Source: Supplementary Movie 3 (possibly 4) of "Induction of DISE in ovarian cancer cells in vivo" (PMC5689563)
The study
The authors put CD95L-derived small RNAs into human HeyA8 ovarian cancer cells, in culture and in mouse xenografts, and follow cell growth and survival. Here the cells carry pTIP, a vector that makes a short hairpin RNA when doxycycline (Dox) is added.

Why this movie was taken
It is part of a long-term culture in Dox, with 250 cells plated per well. If Movie 3, the cells carry shL3, the CD95L-derived hairpin (well H5); if Movie 4, they carry the scrambled control, shScr. The file itself does not say which, and an earlier movie of the same cells without Dox cannot be fully excluded. It is a single grey phase-contrast field from an IncuCyte ZOOM (10x objective), with no fluorescent marker shown. The field is 1.70 x 1.27 mm; scale bar 300 µm. The printed clock runs from day 3, 0:00 to day 10, 21:06; its zero point is not stated.

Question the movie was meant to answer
How do the number, shape and coverage of the cells change over about eight days, and where in the field?

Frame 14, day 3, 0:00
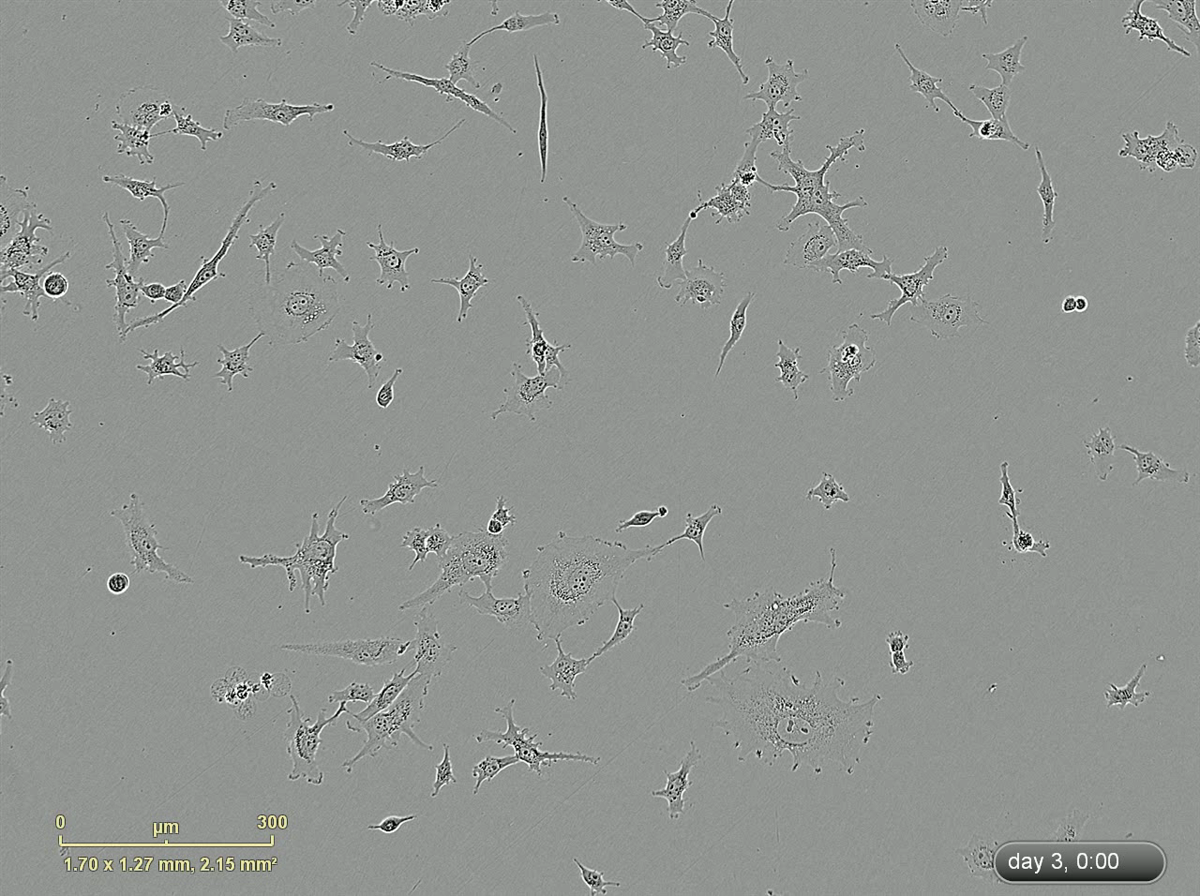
HeyA8 cells are adherent human ovarian cancer cells that normally spread, crawl and divide until they crowd together. In these cells, Dox should switch on a hairpin from pTIP, which the cell's RNA-interference machinery trims into a short guide strand that silences matching mRNAs. In HeyA8 cells, pTIP-driven shL3 is lethal, and CD95L-derived hairpins kill by silencing many survival genes at once [PMC5655136]; a scrambled hairpin should leave growth largely intact. The companion movies match the legends for shL3 without Dox, shL3 with Dox and shL3 clone H5, so by elimination this well very probably carries shScr.

At day 3 the culture is sparse, with roughly 110 cells on about a quarter of the surface. About 40 cells lay in the field when imaging began at day 0, so growth has been slow at first, little more than one doubling in three days, as newly plated cells settled and spread. Most are attached, either spindle-shaped or star-shaped with several protrusions, and touch few neighbours. A few giant, thinly spread cells in the lower half reach 150 to 250 µm, perhaps polyploid after failed division. One cluster at lower left has collapsed into dark granules among pale blisters, which fits cell death. Isolated round cells may be dividing or dying; one frame cannot distinguish these.

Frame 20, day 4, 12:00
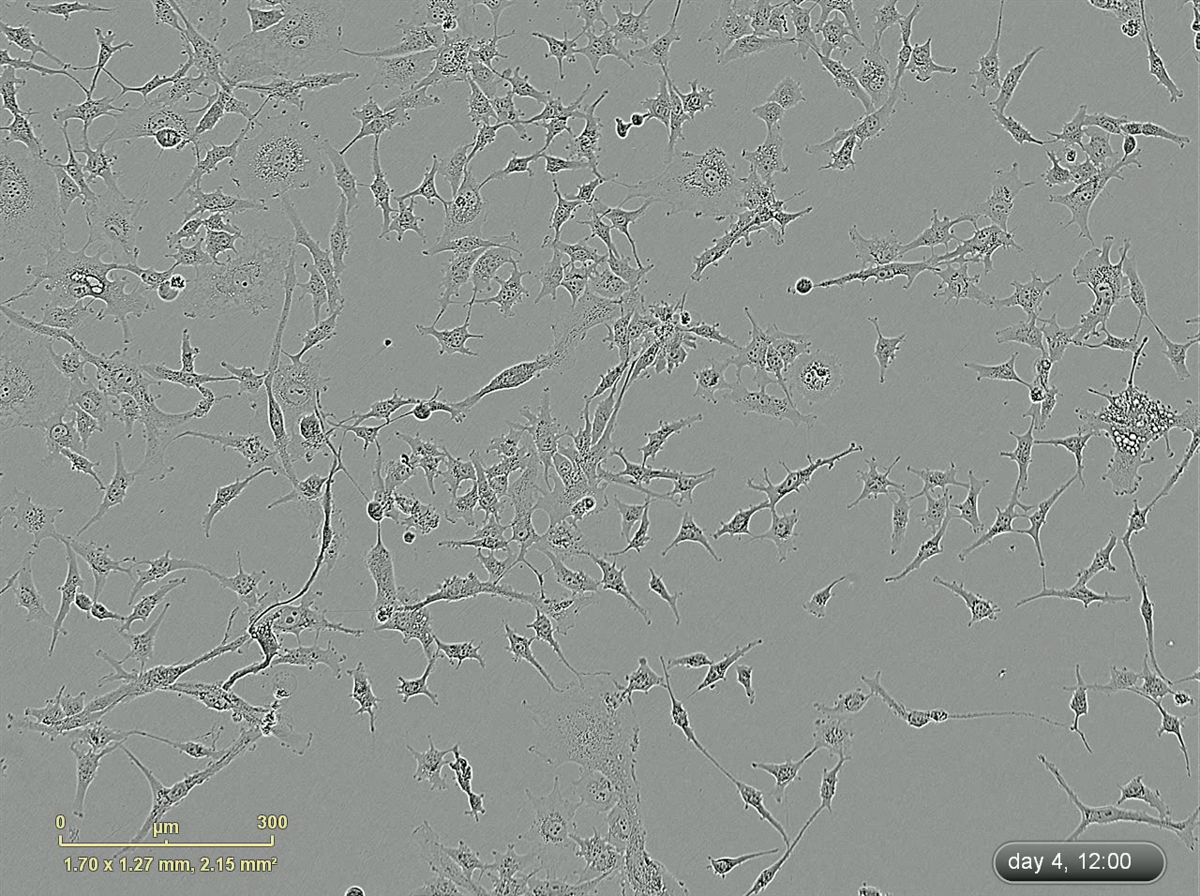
The population is proliferating: about 110 cells have become roughly 300 in 36 hours. If most of the gain is local, that means a doubling time of about a day, although cells crawling in across the edges may add to it. The increase is gradual, with no pause or wave of loss, so most cells are not arrested. That is the course expected for a scrambled hairpin.

Coverage has risen from about a quarter to over half but is uneven. Cells in the upper left and centre now touch many neighbours, while the lower right stays open. Spindle cells stretch and regroup into changing strands between six-hour frames, showing active motility.

Several giant, flattened cells now lie among small ones toward the left, so enlargement affects a minority. Failed division or fusion could produce them. Death is also limited: the earlier dead cluster stayed put for a day while neighbours advanced around it, and a large, frothy cell near the right edge looks heavily vacuolated, perhaps stressed or dying.

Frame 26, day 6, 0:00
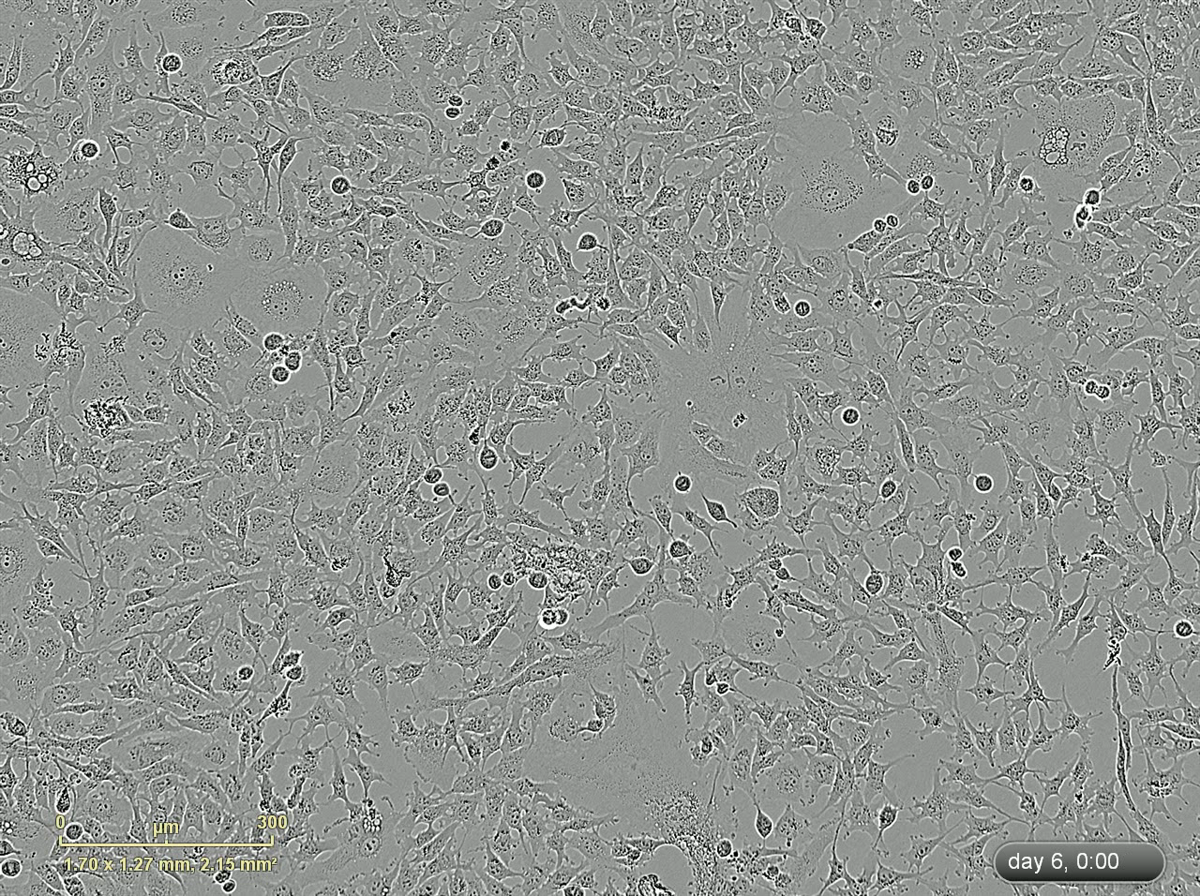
The population keeps growing hard and has become a nearly continuous sheet. Roughly 300 cells have become perhaps 700 to 900, so the doubling time is still about a day if most growth is local. Paired round cells, more numerous at 0:00 than three hours earlier, fit recent division, although not every round cell need be mitotic. Lower-right open ground fills last, and the long strands give way to short, polygonal cells as neighbours crowd them.

Coverage jumps most between day 5, 12:00 and 21:00, from about 80% to over 90%, too fast for division alone, so much of it is flattening. The cells become slightly more drawn-out by 0:00, but bare ground keeps shrinking, so no field-wide retraction follows. Fresh medium could prompt the flattening, but is not documented.

A few giant cells persist among small ones, one more than 200 µm across; their thin margins make some smooth areas look like gaps, although granules around a central nucleus reveal the cell. Granular remains mark scattered deaths. Losses are far outpaced by growth, as expected if the hairpin is not toxic.

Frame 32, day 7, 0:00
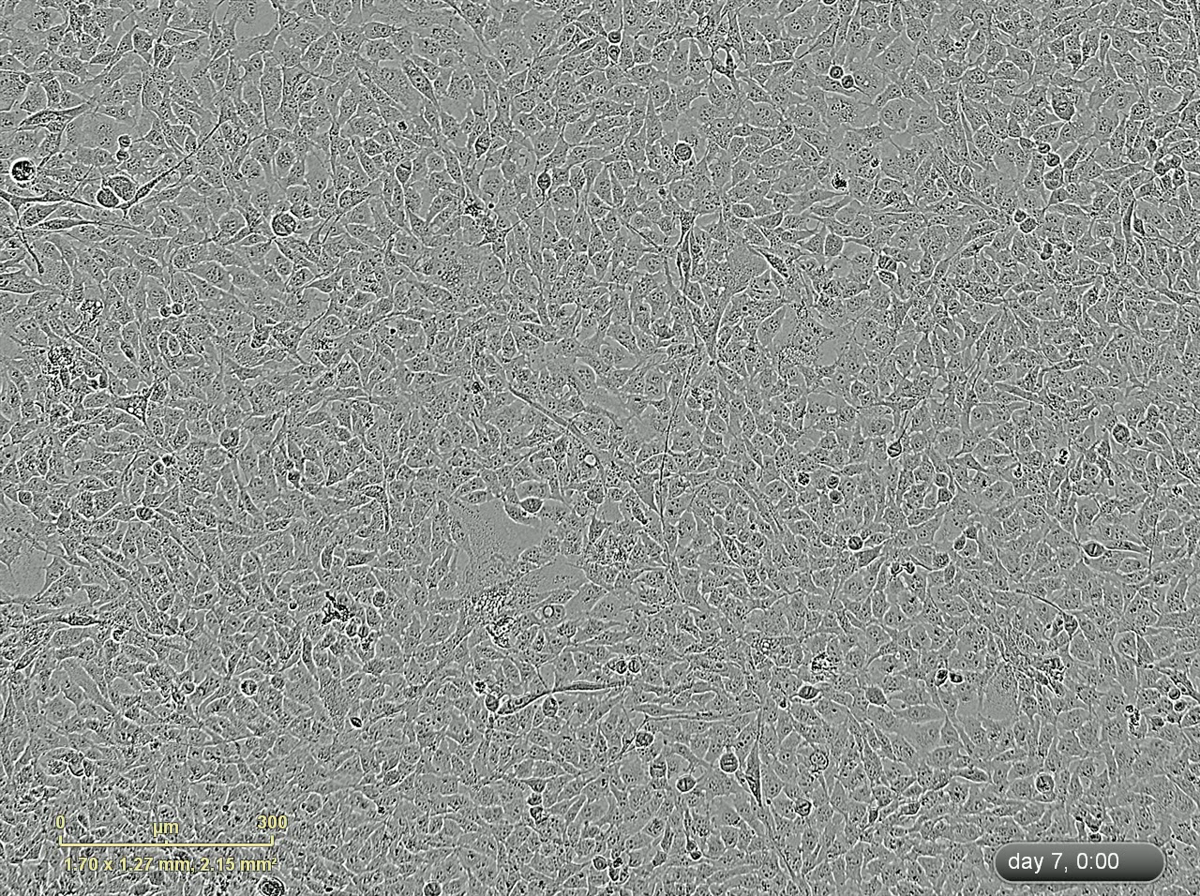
The population closes its gaps and becomes confluent, with probably well over a thousand cells where there were 700 to 900. Almost no bare ground is left by 12:00 to 18:00; after that the cells mainly pack tighter and become smaller and more polygonal. Bare ground shrinks at every step, so the many rounded cells of day 6, 0:00 were not the start of cell loss.

Division continues in the crowded sheet: around 18:00 many round cells carry a dark bar across the middle, which fits chromosomes aligned at metaphase. Crowding has therefore not yet stopped the cycle, as is common in cancer lines. Some thin, elongated cells seem to lie over their neighbours, suggesting weak contact inhibition.

Several giant cells are no longer distinguishable, whether overgrown, retracted, moved or dead. A few remain at the left edge and near the centre, where scattered granules and a nucleus show that the pale ground is a very thin cell rather than bare surface. Granular clusters persist, but deaths stay scattered, so the hairpin is still not slowing or killing the population.

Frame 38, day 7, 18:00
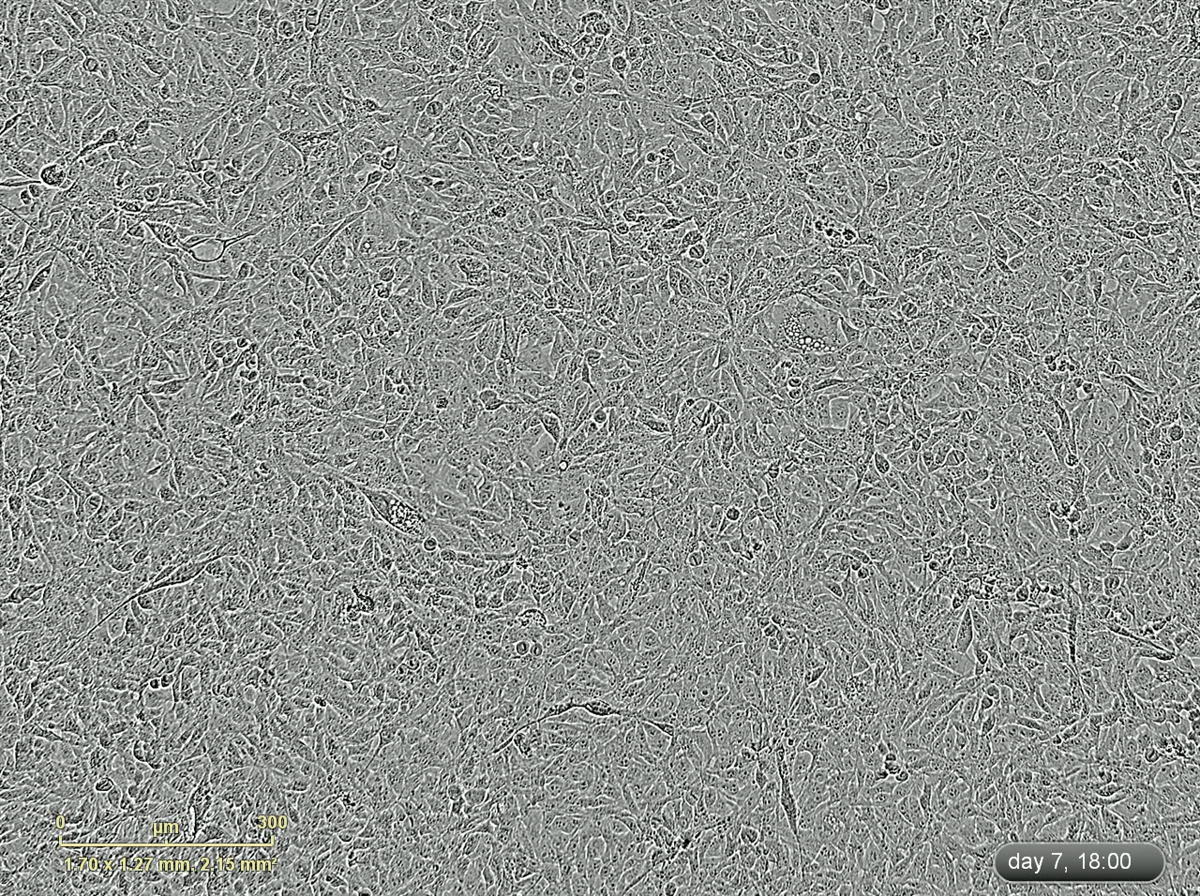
The population has moved from closing its sheet to compressing it: cells become narrower and more tightly packed, often in short aligned or radial groups, and the outlines of individual cells are harder to follow. Pale patches near the centre and at the left edge mostly close by about 9:00, though a smooth one remains beside a large vacuolated cell left of centre. Round cells with a central bar, consistent with metaphase, recur through at least 12:00, so division probably still drives the crowding, although overlap now prevents a reliable count.

A few large cells look stressed. Left of centre, a broad, pale cell seems to narrow between 12:00 and 15:00 into a spindle packed with vacuoles, and another large vacuolated cell stands out right of centre. Crowding or nutrient depletion could contribute. The dark spindle at lower centre persists, probably lying over the sheet.

Granular remains stay scattered, and no broad gaps open. Population-wide hairpin toxicity is not evident, but confluence makes modest losses harder to detect.

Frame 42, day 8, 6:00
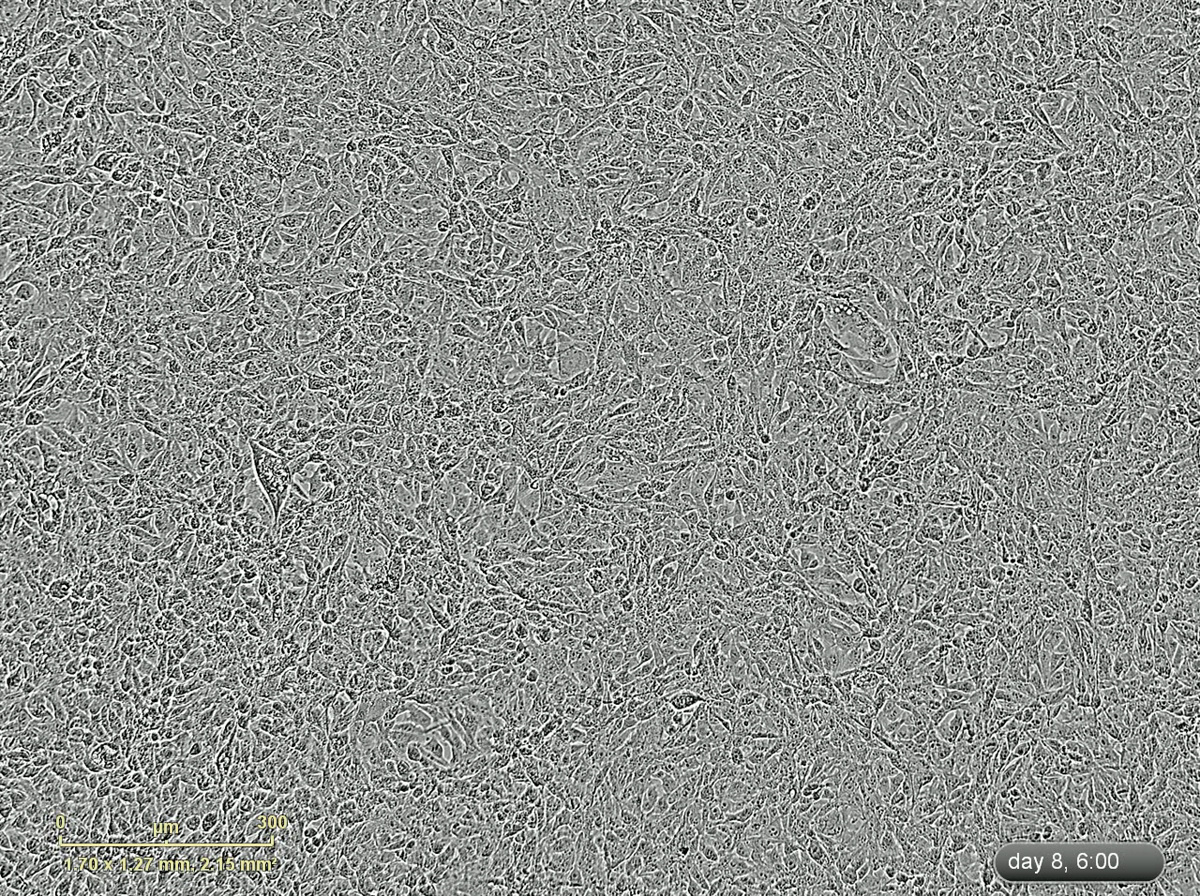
The population, already confluent, crowds further, especially at the lower left, where cells become small, rounded and tightly packed from about 21:00 onward. Continued division with nowhere to spread probably drives this, and cells may now be piling up, although layering and focus make outlines too uncertain to count. Some round cells could be dividing, crowded or dying.

Large and elongated cells remain mobile within the sheet. The vacuolated spindle left of centre stretches through 0:00; a granular triangular cell nearby at 6:00 may be the same cell after retracting, which would mean vacuolation was not promptly fatal. The dark spindle at lower centre moves slightly right and shortens from roughly 250 to 60 µm, with a bright vacuole in its body at 0:00 and 3:00, showing that it was alive and contractile.

Right of centre, the large vacuolated cell becomes a pale, folded whorl, perhaps retracting or overgrown. Other smooth patches open or persist. They may be thin giant cells or small local gaps; widespread loss is still not visible.

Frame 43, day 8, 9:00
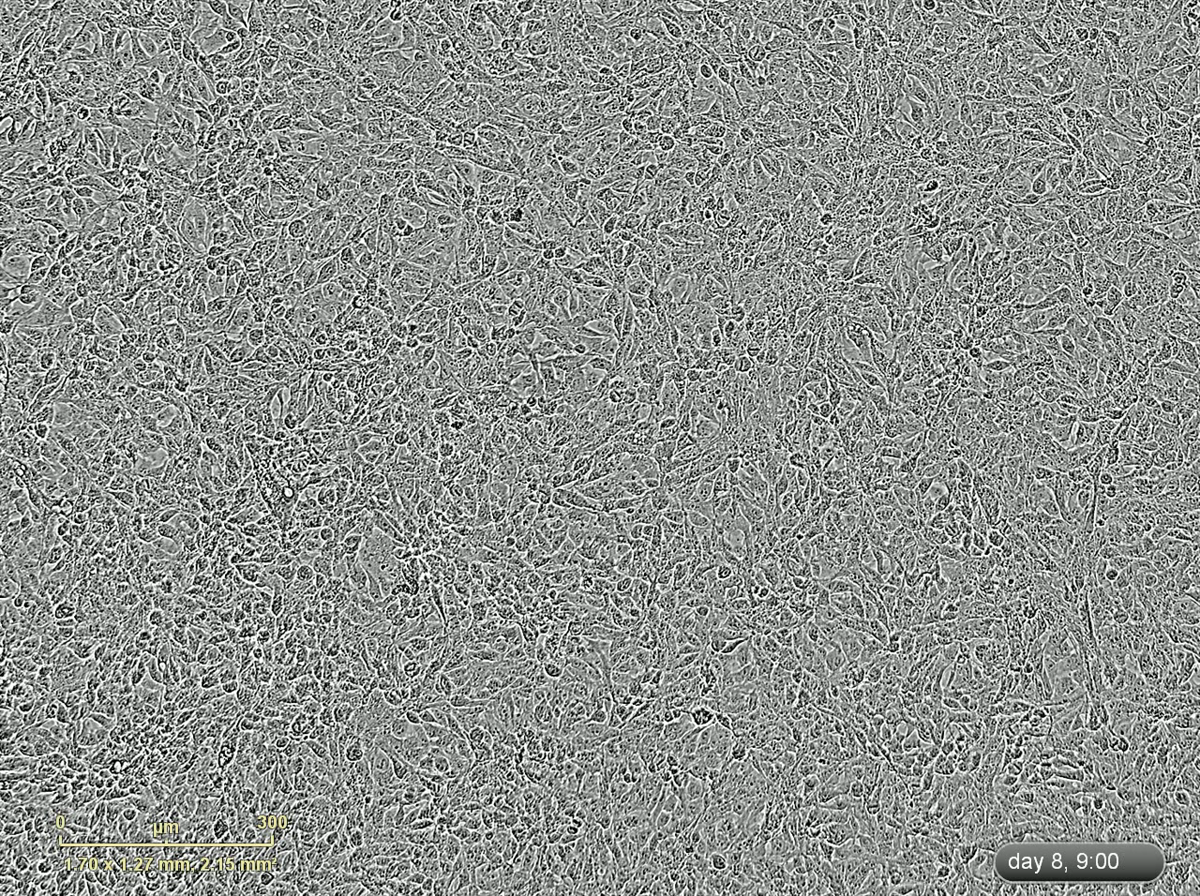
The population stays confluent, and in three hours its main visible change is in the large, stressed cells rather than the sheet as a whole. The granular triangular cell left of centre loses its sharp, retracted edge; at what is probably the same site, its vacuole-rich body looks flatter among its neighbours and holds a refractile sphere nearly 20 µm across. It may be spreading again with a swollen vacuole, or breaking down, so its survival is now uncertain.

The folded whorls right of centre and toward the lower left disappear without leaving matching bare holes. Thin giant cells may have re-flattened, or loosened cells lying on top may have detached. Below the triangular cell, a smooth patch about 60 by 110 µm enlarges beside a dark granular clump, consistent with either a thin cell spreading or a small gap opening near a dying one.

Small, rounded cells remain densely packed at lower left, with no broad loss to suggest population-wide hairpin toxicity.

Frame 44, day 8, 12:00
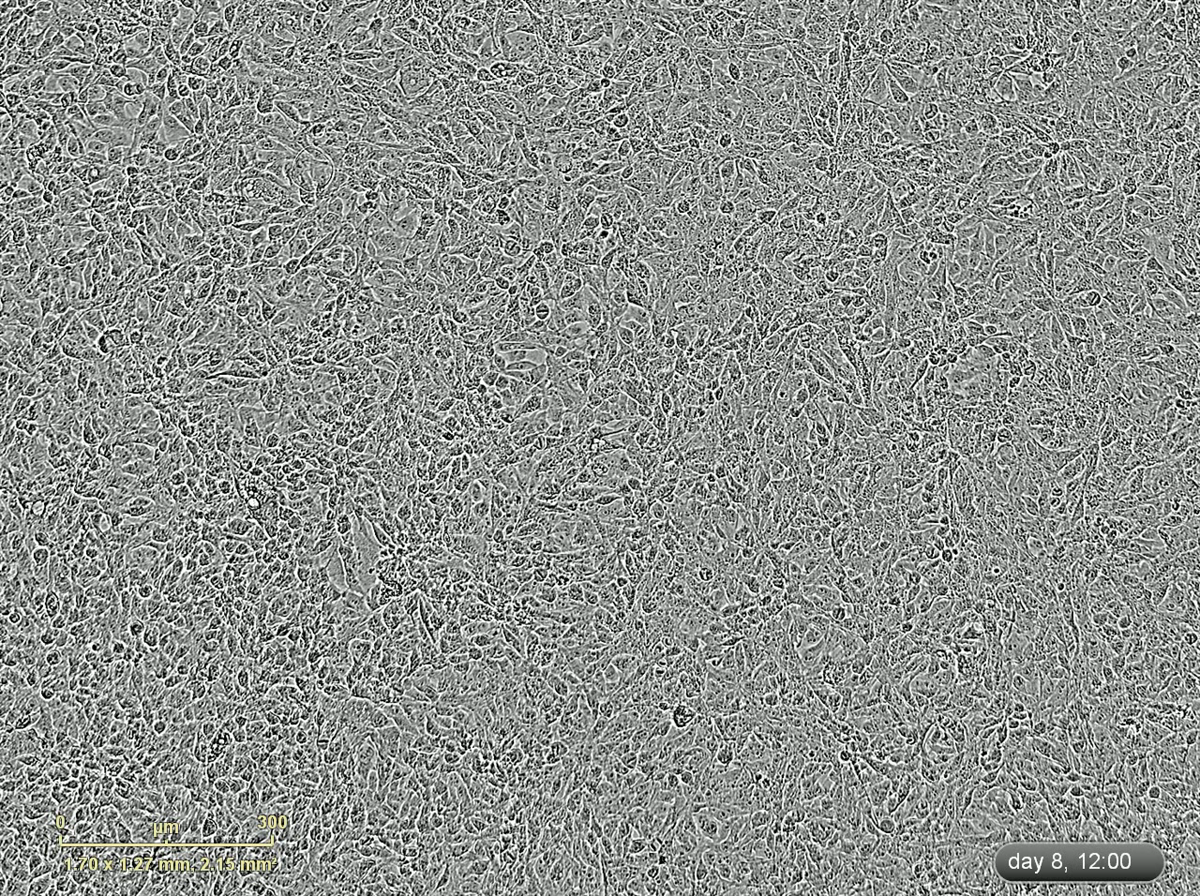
The left half of the sheet packs tighter still, while its few abnormal cells persist rather than spreading damage. Small, rounded cells now occupy much of the ground around several pale, smooth patches that were distinct three hours ago, so these were probably thin cells overgrown or squeezed by neighbours, or small gaps that closed. Round cells with a central bar, consistent with metaphase, appear above the centre, so division still feeds the crowding.

The vacuole-rich cell left of centre keeps its large refractile sphere. Its body looks more compact, and the lack of obvious fragmentation favours a stressed but intact cell over rapid breakdown. The smooth patch below it is now sharply edged, almost featureless and split by a thin border. That could be two very thin cells or a small gap crossed by a process. The dark granular clump beside it remains, probably a dying cell or debris.

Such local injury still does not suggest population-wide hairpin toxicity.

